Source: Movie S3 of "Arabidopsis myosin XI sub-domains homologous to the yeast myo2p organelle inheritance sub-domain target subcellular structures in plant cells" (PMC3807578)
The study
The authors fused short, 42-amino-acid pieces of the tails of Arabidopsis myosin XI motors (the "PAL sub-domains", homologous to a cargo-related region of yeast myo2p) to YFP. They expressed them transiently in Nicotiana benthamiana leaf epidermal cells by Agrobacterium infiltration, to see where they go and whether these motorless pieces alter organelle behaviour.

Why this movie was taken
It is one of four movies (S1-S4), each of a single PAL fusion expressed alone. By file number this should be the myosin XI-D fusion; the frames carry no construct label, so this is not certain. Yellow is the YFP fusion; there is no second marker. Single panel, confocal time-lapse, 5 frames; the printed clock runs from 0 to 13.061 s, about 3.3 s per frame if evenly spaced. Printed scale bar 10 µm.

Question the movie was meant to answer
How is the YFP signal distributed in the cell, and what, if anything, do the labelled structures do over these seconds?

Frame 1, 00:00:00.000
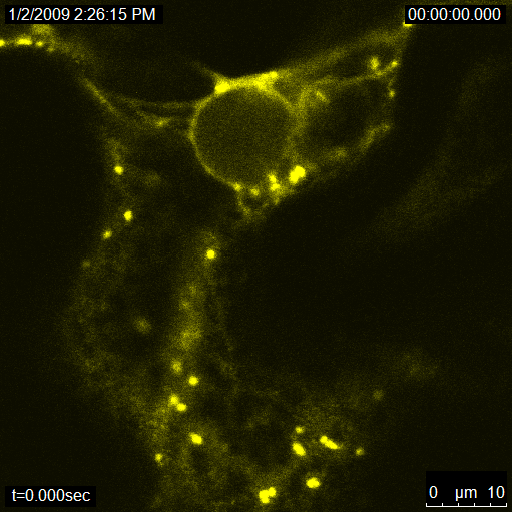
This is a leaf epidermal cell whose large vacuole confines the cytoplasm to a thin peripheral layer, a pocket around the nucleus and strands crossing between them. In plant cells, myosin XI motors walk along actin bundles in these strands; their tails bind cargo, and their movement drives much of organelle traffic and streaming. The fusion here carries only a 42-residue tail piece with YFP and no motor, so it can mark what that piece binds but cannot itself pull. Longer motorless tails are known to slow organelles, probably by competing with native myosins, and the movie asks whether this short piece leaves movement intact.

At the start, the fusion is split between a diffuse cytoplasmic pool and discrete bodies. The pool outlines the roughly 13 µm nucleus, thickens where strands join it, and fills those strands. The nuclear interior is dimmer than this rim but brighter than the vacuole, so some fusion may have entered, as a protein this small could. The bodies, about 1 µm across, cluster beside the nucleus and scatter through the cytoplasm; some are paired or elongated. They could be Golgi stacks, peroxisomes, other organelles or protein aggregates, which one marker cannot separate. One frame cannot show whether they move.

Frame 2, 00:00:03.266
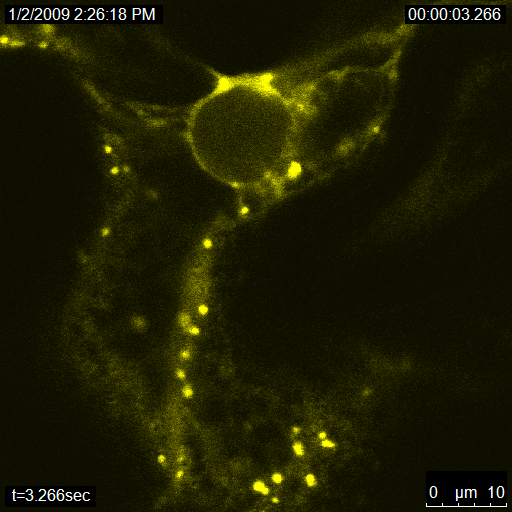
Organelle-like bodies are still travelling in this cell, so the motorless tail piece has not shut down transport. In the strand running away from the nucleus, the bodies have rearranged within 3.3 s into a near single file, and as a group they now lie about 3 µm closer to the nucleus, roughly 1 µm/s. Individual matches are uncertain over this gap, so single bodies may be faster. Net travel along the strand fits native myosins on actin bundles, or streaming they drive, better than diffusion. In leaf cells of this species, inert tracer particles are carried as fast as Golgi stacks and peroxisomes (PMC4591342), so movement does not exclude aggregates. The strand itself has also swung sideways by about 1-2 µm at its far end, so its tracks are not fixed.

Other bodies barely move: the large one beside the nucleus and most of the cluster in the far cytoplasm shift by about half a micrometre, little more than the nucleus. They may be tethered or away from active tracks. Bodies have also left and appeared in the strands flanking the nucleus, by transport or by crossing the focal plane. The fusion's diffuse pool still surrounds the nucleus and fills the strands. Without an untreated control, partial slowing cannot be judged.

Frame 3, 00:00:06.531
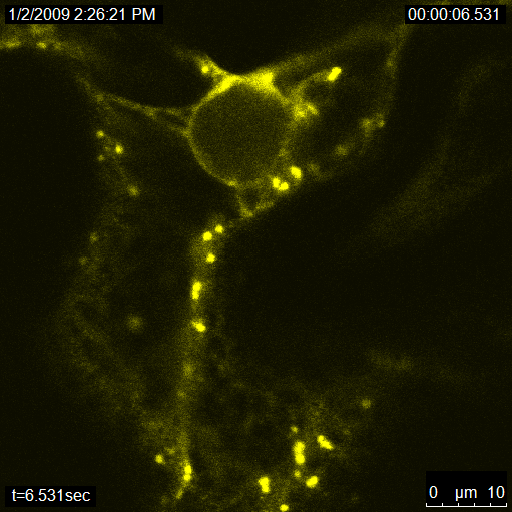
The organelle-like bodies in the strand have probably moved together toward the nucleus, faster than before. The lower middle of the strand, which held a file of five, is now nearly empty, and the group lies about 6 µm nearer the nucleus, some merged into elongated pairs. That is roughly 2 µm/s, and a shift of the whole group suggests a shared track or local stream, probably driven by native myosin XI on actin, although individual matches remain uncertain.

The large perinuclear body has stayed put, so fast and stationary bodies coexist within a few micrometres. It now measures about 1.4 µm rather than 2 µm, and two bodies have appeared beside it, so it may have been a cluster that is separating. In the far cytoplasm most bodies only jostle or pair, without directed travel.

The cytoplasm itself is being remodelled. The strand that arched from the pocket above the nucleus to the cell edge is now interrupted in this plane, and a bright body sits at its free end; the strand may have broken and begun to retract, or part of it may have left focus. Cytoplasm is also gathering into a loose mass about 3 µm across beside the nucleus. The fusion's diffuse pool and dimmer nuclear signal persist.

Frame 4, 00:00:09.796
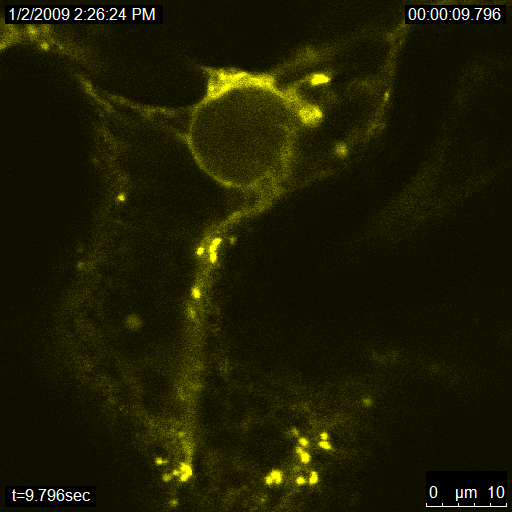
The organelle-like bodies have bunched where the strand bends, short of the nucleus. The trailing bodies have probably kept moving nuclearward by 4-5 µm, about 1.4 µm/s, while the leading ones have not advanced visibly past the bend, so followers may be catching up with slower bodies at a junction of actin bundles. A second reading is that one trailing body paused and others regrouped; neither actin nor myosin is visible here. The large body beside the nucleus, still in place until now, has gone with its two neighbours, so stationary bodies can set off along the strand, unless they left focus.

The cytoplasm is also being reshaped. The gap where the strand meets the nucleus has filled in, although a small focus change could contribute, and the pocket above the nucleus has broadened. The loose mass beside the nucleus has grown brighter and rounder, still nearly 3 µm wide and mottled, as a cluster of unresolved bodies would be. The bright body on the shortened strand above has come about 2 µm back toward the nucleus, consistent with retraction. At the far end of the strand bodies have formed a tight clump. In the far cytoplasm, other bodies regroup over about 1-2 µm. The fusion's diffuse pool follows these changes, so it mostly reports where cytoplasm lies.

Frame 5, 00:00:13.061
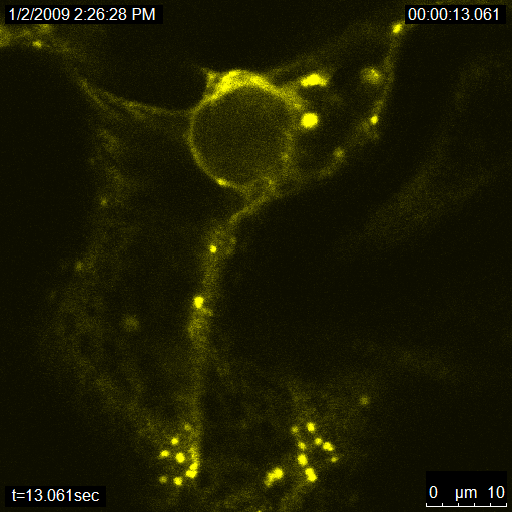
The organelle-like bodies have broken up their bunch at the bend of the strand, so it was a brief meeting rather than a lasting jam. One body remains there and another has slipped about 1 µm away from the nucleus; the rest left along the strand or out of focus. At the far end of the strand the tight clump has opened into about eight separate bodies, more likely by local rearrangement and focus change than by arrival from the bend, about 25 µm away. The neighbouring cluster keeps nearly the same number of bodies, which argues against a general change of focus. The strand has swung further sideways and its far half now lies about 3 µm from where it began, so the actin tracks inside it have probably been carried along.

In the strand flanking the nucleus, one body may have travelled about 3 µm, about 1 µm/s. The mass beside the nucleus is now compact, bright and about 2 µm wide. Its total signal has not risen, so material already there has probably drawn together, although its centre is too bright to measure fully.

Over 13 s, the fusion marks a diffuse pool and bodies that move in stop-and-go fashion. Transport persists, probably on native myosins, but this movie cannot identify the bodies or exclude partial inhibition.

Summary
In this leaf epidermal cell, a large vacuole leaves cytoplasm only as a thin layer, a pocket around the nucleus and connecting strands. In plant cells, myosin XI motors on actin bundles move organelles and drive streaming there. Neither actin nor the native motors are visible here. The motorless tail fusion occupies a diffuse cytoplasmic pool and bodies about 1 µm across. Between 0 and 3.3 s the bodies in the strand below the nucleus rearranged into a file and shifted about 3 µm nuclearward as a group. By 6.5 s they had moved about 6 µm further, roughly 2 µm/s, and at 9.8 s the trailing ones had probably caught up in a bunch at the strand's bend. By 13.1 s that bunch had dispersed. A large perinuclear body stayed put until 6.5 s and was gone at 9.8 s. In the far cytoplasm, bodies mostly jostled and regrouped. The cytoplasm was also remodelled: the strand swung sideways, by about 3 µm in its far half, its junction with the nuclear pocket became continuous by 9.8 s, and a strand above the nucleus was interrupted from 6.5 s. Native myosins probably drive this stop-and-go traffic.

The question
Partly answered. All five frames show the fusion in a diffuse pool around the nucleus and in strands, plus discrete bodies; a weaker signal lies over the nuclear interior. The movie also shows that labelled bodies still move: the strand population shifts toward the nucleus through 6.5 s, bunches at 9.8 s and disperses by 13.1 s, while other bodies barely move. Group shifts of about 1-2 µm/s lie near the mean speeds of 0.6-1.5 µm/s reported for organelles in leaf cells of this species, where inert tracer particles move equally fast (PMC4591342). Speed therefore cannot separate motor transport from passive streaming. Individual tracks remain uncertain at 3.3 s intervals in one focal plane. Without a second marker or control, the movie cannot identify the bodies or exclude partial inhibition. The construct is unconfirmed.

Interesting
First, bodies at the strand's far end increase from two or three at 0 s to about eight at 13.1 s, while a neighbouring cluster stays nearly constant in number. This could be a collecting site where tracks end or anchor to endoplasmic reticulum, but the strand also swings sideways and may carry bodies into focus. The increase in focus is clear; accumulation is uncertain. Fast volume imaging with an actin marker, with and without latrunculin, would test it.

Second, a soft mass beside the nucleus, loose at 6.5 s and mottled at 9.8 s, becomes compact and bright by 13.1 s without a rise in total signal. That favours organelles gathering or protein condensing over a new body entering focus, with low to moderate confidence because the brightest part is clipped. Z-stacks, organelle markers and photobleaching would separate these.

Third, the nuclear interior is brighter than the vacuole but dimmest near its middle, rising gradually toward the rim, with no sharply bounded dark nucleolus. Out-of-focus perinuclear cytoplasm could give this pattern, so I have only low to moderate confidence that the fusion, or cleaved YFP, enters by diffusion. A nuclear marker with z-stacks, free YFP and an immunoblot would test it.

